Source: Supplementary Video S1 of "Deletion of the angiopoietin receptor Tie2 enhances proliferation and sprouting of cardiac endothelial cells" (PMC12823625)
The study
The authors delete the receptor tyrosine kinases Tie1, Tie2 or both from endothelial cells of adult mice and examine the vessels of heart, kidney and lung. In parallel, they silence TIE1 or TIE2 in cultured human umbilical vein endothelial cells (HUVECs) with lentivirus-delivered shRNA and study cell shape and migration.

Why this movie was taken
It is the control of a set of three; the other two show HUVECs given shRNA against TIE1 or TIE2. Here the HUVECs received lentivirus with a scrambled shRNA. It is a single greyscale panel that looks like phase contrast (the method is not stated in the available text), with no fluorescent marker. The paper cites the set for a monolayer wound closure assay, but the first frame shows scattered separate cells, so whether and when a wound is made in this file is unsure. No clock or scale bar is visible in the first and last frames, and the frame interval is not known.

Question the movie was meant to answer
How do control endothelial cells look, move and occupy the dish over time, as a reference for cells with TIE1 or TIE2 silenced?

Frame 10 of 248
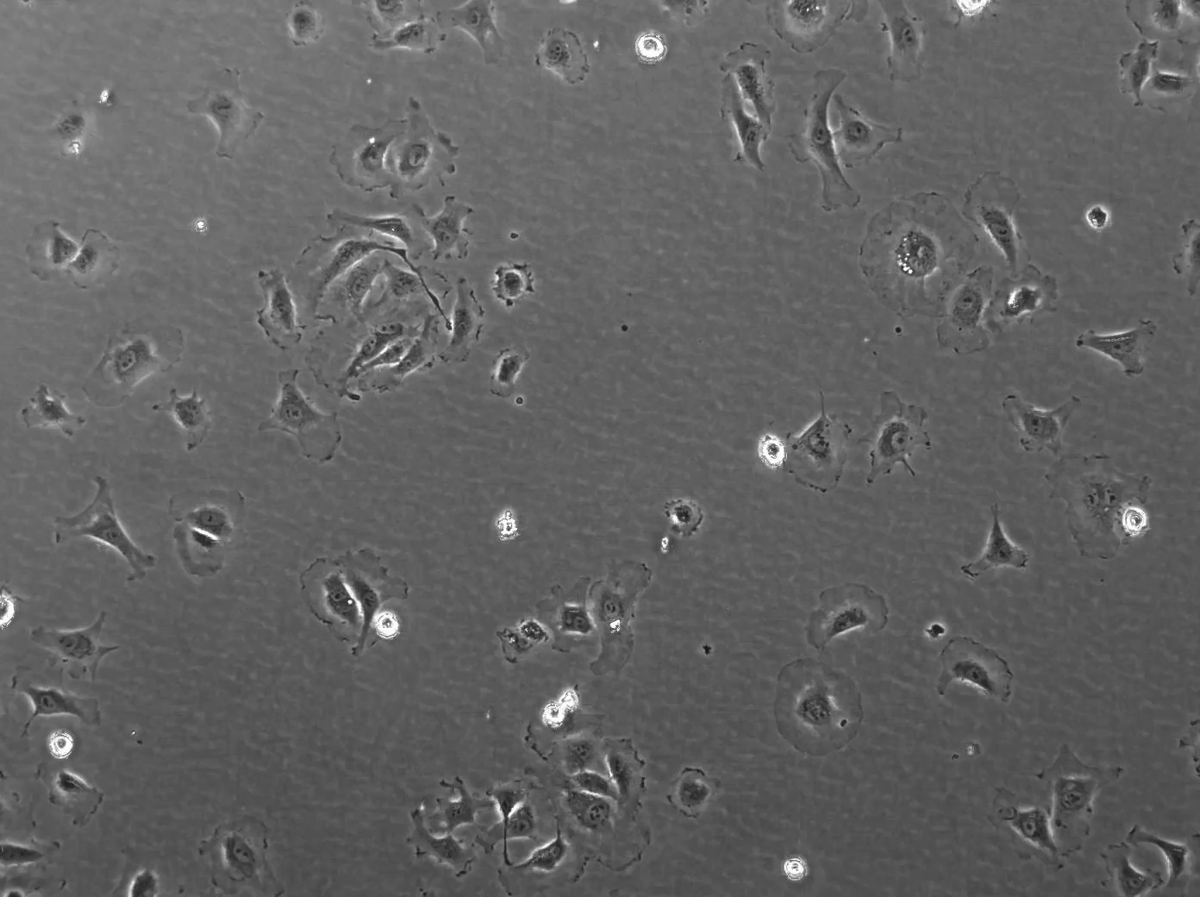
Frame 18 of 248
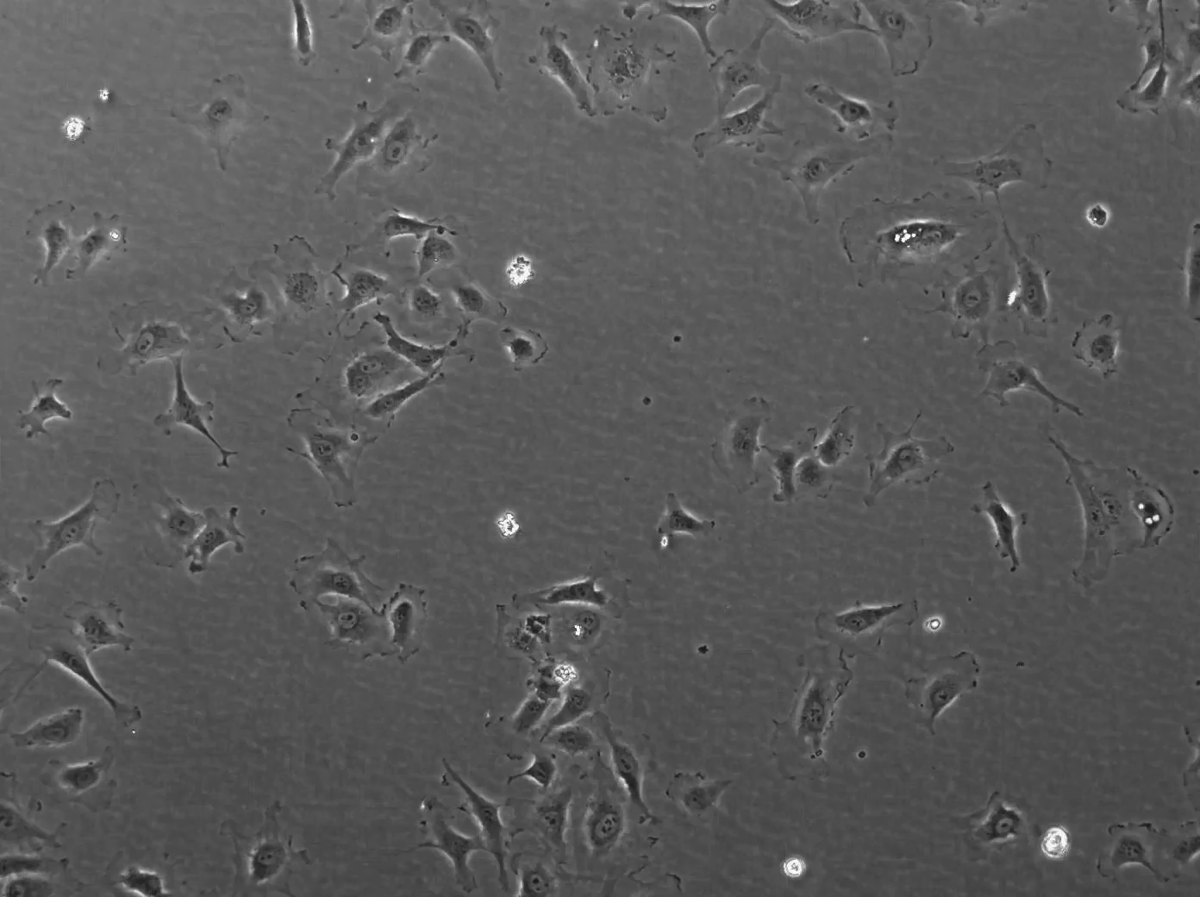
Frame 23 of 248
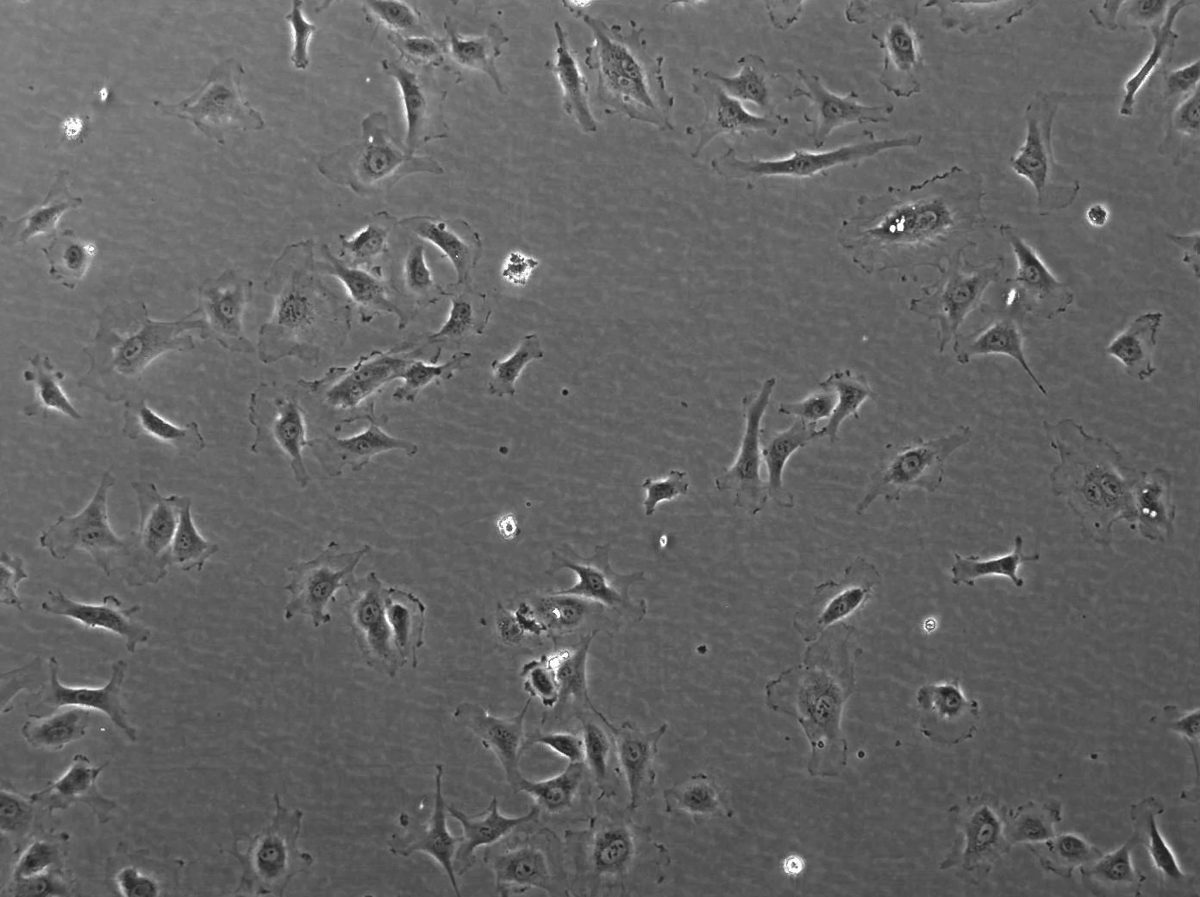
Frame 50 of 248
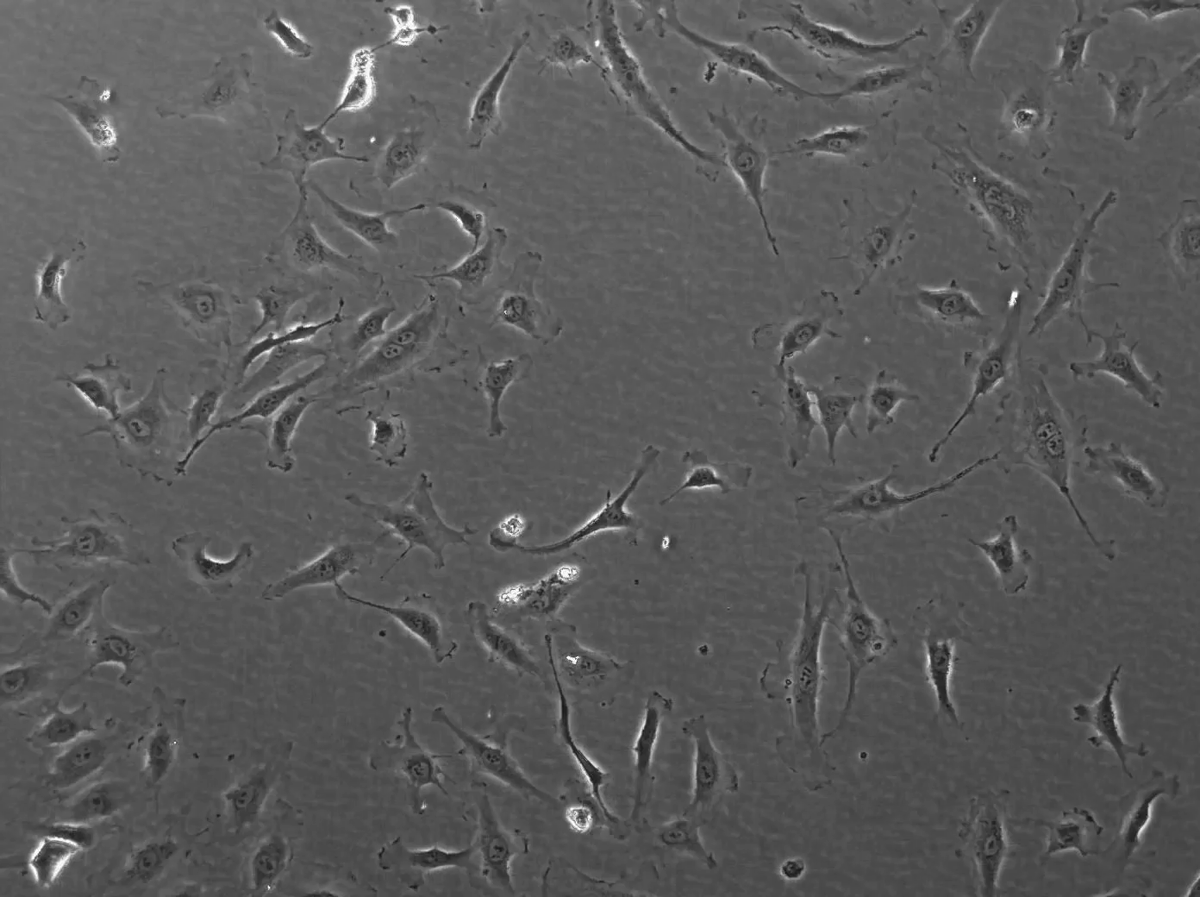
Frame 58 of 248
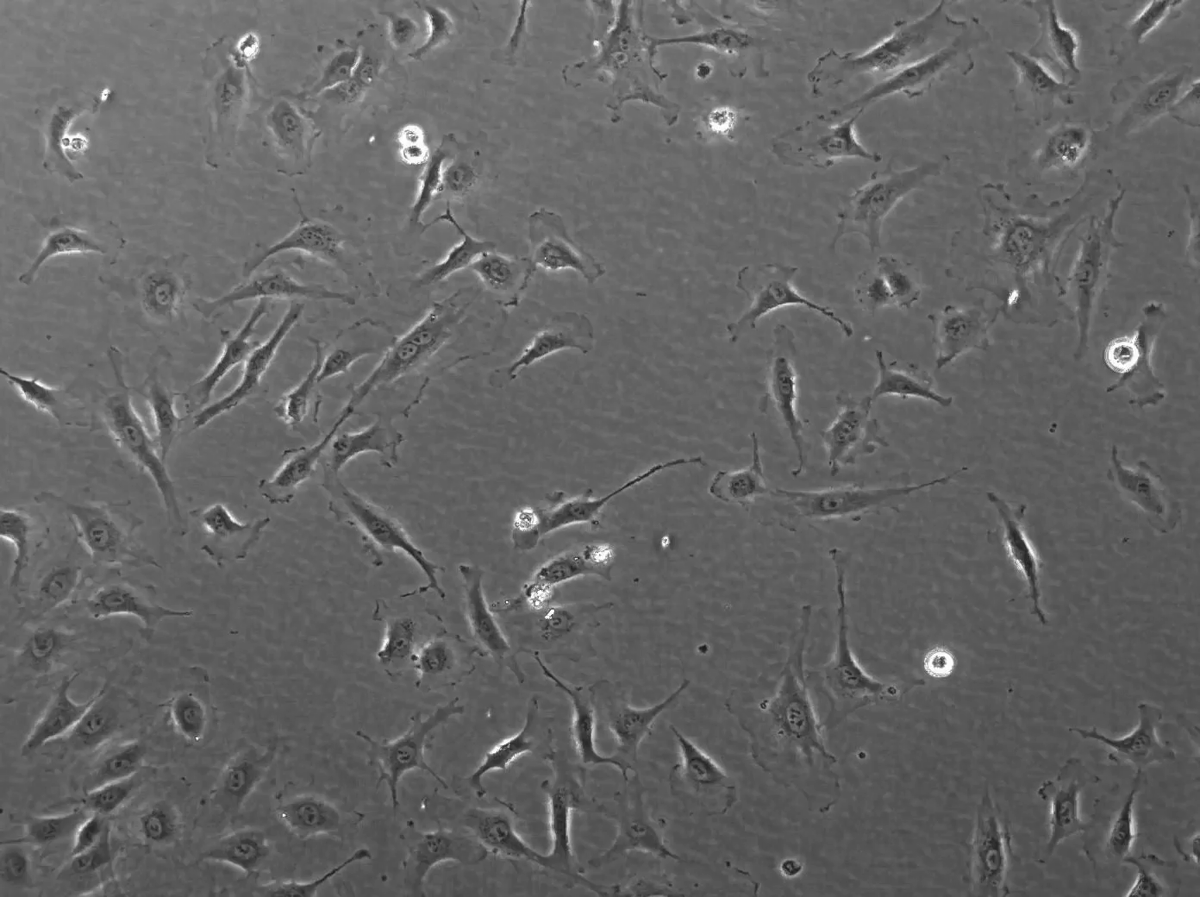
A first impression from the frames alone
One long-lived, undivided binucleate cell is twice the centre of local order. Seen: a broad cell with two adjacent nuclei has neighbours wrapped in curved, parallel array around it early (8-15) and stretched parallel to it around frame 50. Much later (about 190-248) it lies along the axis of a spindle band whose orientation outlasts changes of neighbours. It does not divide while most of the field proliferates. Inference: a large, slow, strongly adherent, possibly polyploid or senescent endothelial cell may act as a steric or adhesive template for passing cells. Not shown: that it causes the alignment; it may simply be swept into an ordered region.

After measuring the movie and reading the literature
Two-nucleus vessel cell: lasting, not shown organising neighbours
One large vessel-lining cell with two nuclei was followed undivided through about 35 hours of filming, but the cells around it were on average no better lined up than those around other cells, and the two short ordered spells near it do not show that it caused the order.

The tests that would prove an organiser were not run: no other binucleate cell was tracked, comparison cells were not matched for size or speed, and ablation is impossible here. The conclusions below rest on one cell in one movie.

The first reader noticed a broad endothelial cell with two nuclei that seemed to sit at the centre of ordered neighbours in control HUVECs. The cell is real. Its paired nuclei can be followed from about frame 7 to 243 without rounding or division. Images were taken every 15 min and 149 of the 248 frames are unique, so it persists undivided for about 35 h while neighbours round up and split. Several other cells in the field look binucleate, so it is not unique.

Two of the reader's three ordered episodes hold up. The early wrap is seen: edges run tangentially at the 95th-100th percentile at frames 7-13, centred 9-23 px from the cell until frame 11. A clump of rounded cells had landed there, the pattern is present at frame 5 and gone by 20; that the clump's spreading caused it is inference. Around frame 50, order is ordinary. The late band is a brief true excess: at frames 189-214 neighbours align with the cell at the 95th percentile of other cells, 90-93% with wider exclusion of its own body. It is still high at 229 and unremarkable at 234-239.

Across 72 sampled frames the cell ranks at the 47th percentile for order and 51st for alignment. Alignment reaches the 90th percentile in 11 of 72, seven of them in the late band. Implanted bars raised the measure, though six bars barely did.

Timing leans against a template but does not settle it. With the cell cut out, the later band site already ran at 47 degrees at frame 160 while the cell pointed at 168 degrees, and it kept 44-64 degrees once the nuclei were 91-139 px away. Against my reading, the earlier direction wandered, order dipped at 176, and site order without the cell was only the 38th-91st percentile. Much of the visible band is this long cell, with another large cell parallel beside it.

The paper reports shape ratios for the videos, not this; the Fig S4d image could not be opened. Multinucleated HUVECs are known (PMC13362034), as is local endothelial order (PMC12518141). Verdict: persistent binucleate cell confirmed; organiser role not supported, cause untested.

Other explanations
1. Steric or adhesive template (the reader's idea), about 10%. For: wrap centred near the cell at frames 7-11; neighbours aligned at 189-214, also with wider strips; site order dips at 176 and recovers as the cell settles. Against: no mean excess at 22-185 (alignment percentile means 0.52, 0.47, 0.35), nor at 234-239.
2. Self-measurement: a very long cell counted as its own band. Partly true. For: cutting it out lowers the fixed-site percentile from up to 1.00 to 0.38-0.91. Against: neighbour alignment stays 0.22-0.26 with strips of 42-55 px half-width.
3. Two large cells lying side by side make the band, about 10%. For: a second large, apparently binucleate cell lies parallel at 199. Against: not separately tracked or removed.
4. The track joins different cells, under 3%. Against: paired nuclei continuous at close spacing.
5. Imaging artefact, under 3%. Repeated frames are padding and most shifts are 0-3 px; neither creates local alignment.

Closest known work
Nearest, opened: PMC13362034, multinucleated variant endothelial cells derived from HUVECs, with altered cytoskeleton and adhesion gene programmes. Same: multinucleated HUVECs. Differs: no neighbour order or single-cell history in the passages read.
PMC8835708 (opened): giant multinucleated endothelial cells in human aorta and primary culture. Same: a large multinucleated endothelial cell among ordinary ones. Differs: lymphocytes and uptake, not alignment.
PMC9332840 (opened): review linking multinucleated giant cells and senescent arrest; no neighbour order found.
PMC12518141 (opened): nematic order and defects in human aortic endothelial layers under flow. Same: local endothelial order; differs: flow, no binucleate centre.
PMC11459176 (abstract only): model where friction and motility give local order.
Left as new: only a single uncontrolled case of an undivided binucleate HUVEC with two brief ordered spells, which is not a finding by itself.

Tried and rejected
Ranking of order, axis alignment and tangential wrap against other cells, random points and coherence-matched cells: no whole-track excess. Four strip/ring settings: same picture, slightly higher means (0.56-0.61) in a subset weighted to late frames; at 219-239 wider settings gave alignment 0.72-0.84. Fixed band site without removing the cell gave 0.26-0.47, up to the 100th percentile; it fell when the cell was cut out, so it is not used as evidence. The comparison 'cells' are texture peaks, not segmented cells, so size and speed were not matched. Not run: nuclear size or ploidy, division counts, other binucleate cells, measurement in S2 and S3. Track switching and repeat-frame artefacts rejected.

